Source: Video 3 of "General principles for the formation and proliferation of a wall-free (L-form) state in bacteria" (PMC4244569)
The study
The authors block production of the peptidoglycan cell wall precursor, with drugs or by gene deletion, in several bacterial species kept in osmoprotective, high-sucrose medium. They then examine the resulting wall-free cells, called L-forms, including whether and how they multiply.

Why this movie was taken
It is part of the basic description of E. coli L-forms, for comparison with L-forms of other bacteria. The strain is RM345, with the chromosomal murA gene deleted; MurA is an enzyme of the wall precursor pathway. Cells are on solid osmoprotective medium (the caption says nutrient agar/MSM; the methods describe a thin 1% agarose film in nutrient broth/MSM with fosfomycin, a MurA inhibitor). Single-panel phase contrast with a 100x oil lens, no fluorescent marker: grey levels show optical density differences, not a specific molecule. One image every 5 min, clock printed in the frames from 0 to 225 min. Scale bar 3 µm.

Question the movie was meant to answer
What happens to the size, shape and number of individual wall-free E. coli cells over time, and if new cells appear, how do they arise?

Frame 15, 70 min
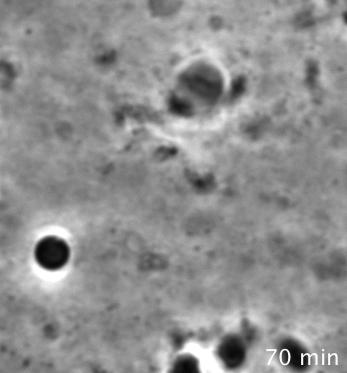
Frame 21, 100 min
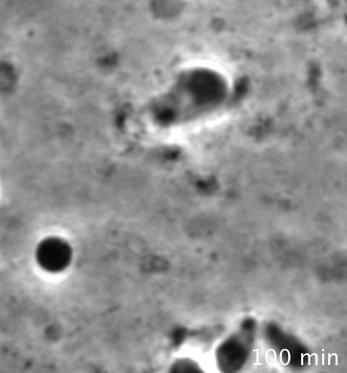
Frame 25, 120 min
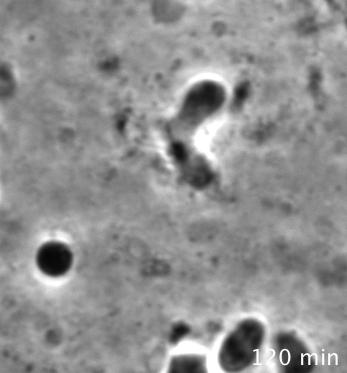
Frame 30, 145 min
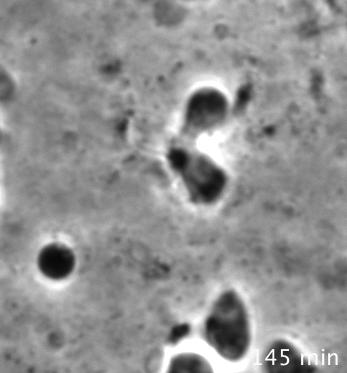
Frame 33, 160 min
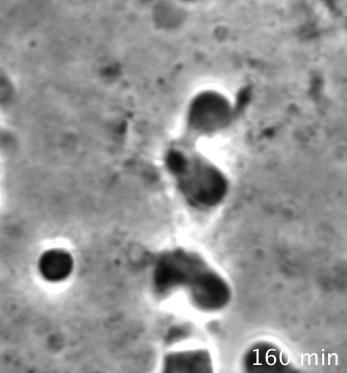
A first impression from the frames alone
One dense body is carried for about 3 h, passes to one branch of the lineage, and turns into a ring. Seen: a dense spot about 1 µm across lies in the lobe from about 45 min and stays in it through elongation and separation. From 185 min a ring-edged body with a paler centre sits in the bud that forms at that end, and it stays with the bud after two scissions. Its identity is continuous from frame to frame but not proven across 180-185 min. It may have begun as the small dark feature among debris at 20 min. Inference: an internal vesicle, a condensed protein or DNA body, a trapped fragment, or an internal daughter-like compartment. Its retention while surrounding cytoplasm flows freely suggests that it is too large for the necks or is membrane-anchored, so one descendant inherits it whole.

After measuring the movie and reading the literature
Dense body follows one branch of wall-free bacteria
In one wall-free E. coli lineage a dark body about 1.3 µm wide seems to travel with one branch for about three hours and ends as a ring, but its identity has gaps and the images cannot show whether it lies inside the cell.

The tests that would decide this (membrane and DNA labels, a z-stack, shorter intervals) cannot be run on this movie. What follows concerns one lineage, seen once.

The dark body is real and conspicuous. A small dark feature lies at the lower edge of the uppermost cell by 15 min, darkens as the lobe spreads around or over it, and drifts slowly with that lobe. At 125-165 min it sits at one end of the lower partner, 1.3-1.5 µm wide and far darker than the cell around it (grey 11-16 against 65-69). As a bud forms there at 180 min, a ring emerges over about 10 min. The ring moves with the bud and the old site becomes bright background, so it is not a fixed particle seen through the cell. It stays with one branch while the lower partner drains to a small ball and a left daughter pinches off.

Continuity is weaker than first described. Between 115 and 120 min the darkest body shifts 1.6 µm, more than its own radius, and there are several large steps from 175 to 200 min. A single object is about 65% likely.

A ring is also weak evidence for a compartment. An isolated sphere in the same movie shows a pale centre by itself at 35 min, and gives ring-like patterns at 190 and 220 min when other cells lie over its site. In Video 4 one free body looks like a ring at 160 min and a disc at 170 min. This control has limits: it shows no clear ring at 200-215 or 225 min, its profiles differ from the body's, and the body's late contrast (34-52 grey levels at 210-225 min) exceeds the lone sphere's 18. Optical effects could account for much of the early ring; late widening from about 1.0 to 1.3 µm is probably real change.

The best account is a vesicle, fragment or debris lump attached to, pressed against or enclosed by the cell and dragged with one end (about 40%). An internal vesicle is nearly as likely (about 30%). Size exclusion at necks and membrane anchoring are untested.

No retained dark body was seen in sampled frames of 4 other movies, of which only Video 4 is E. coli. Figure 3B shows spot and ring in this cell; the text passages read do not mention them. The nearest opened work is on internal vesicles in Listeria L-forms and one-sided aggregate inheritance in walled E. coli.

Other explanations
1. Internal vesicle formed by membrane folding (about 30%). For: the ring moves with the cell, widens and pales while a bright vacuole grows beside it; Video 4 has vacuoles. Against: those vacuoles look pale from the start; this body is the darkest thing in the cell for over 2 h.
2. Spot and ring are different objects, the spot being a thick rounded lobe or pole (about 20%). For: large steps at 115-120 and 175-200 min; a similar dark pole at the other end of the lower partner; bud and spot nearly equal in size at 180 min. Against: one dominant body on each side of the first gap.
3. Condensed protein or DNA body (about 10%). For: dark, compact, follows one branch. Against: widening ring, 1.3-1.5 µm; no marker.
4. Fixed particle seen through the cell: rejected for the ring, since the old site is empty from 180 min.
5. Splice, drift or display fault: no sign; debris tracks smoothly.
'Too large for the necks' and 'membrane-anchored' are untested; neck width was not measured.

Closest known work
Nearest opened: PMC5123018 (keyword passages), Listeria L-forms: primary internal vesicles look like medium in phase contrast; secondary ones inside them are as dense as cytoplasm and can be viable. Same: vesicles inside wall-free cells. Differs: Gram-positive; dense ones sit within pale ones.
Left as new: one E. coli L-form lineage in which a dense body apparently stays with one branch and becomes ring-like.
- PMC6112618 (opened by keyword), walled E. coli: polar aggregates pass to one branch; streptomycin inclusion bodies are visible in phase contrast. Differs: walled cells, marker, no ring.
- PMC7991099 (opened by keyword), E. coli L-form time-lapse: returned passages mention no inherited dense body.
- Not opened, abstract openings only: PMC3368840 (Listeria internal vesicles), PMC9500057 (uptake of outside material by Kitasatospora L-forms; nanoscale cargo), PMC7264237 (spheroplast vacuoles).

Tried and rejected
Fixed particle: rejected for the ring. Drift of about 39 px in x and 8 px in y was corrected; one second registration patch failed in frame 1, so the debris track was the check. Automatic positions at 0-10 min are missing or wrong and unused; after 180 min the darkest-point tracker follows rim or cytoplasm, so circular-symmetry fits were used. Segmented cell areas merge or split neighbours and are unused. Overlap as a full explanation of the ring was rejected: the control's profile differs and the late contrast is stronger. A search for an E. coli L-form dense-body precedent found none in titles and abstracts.

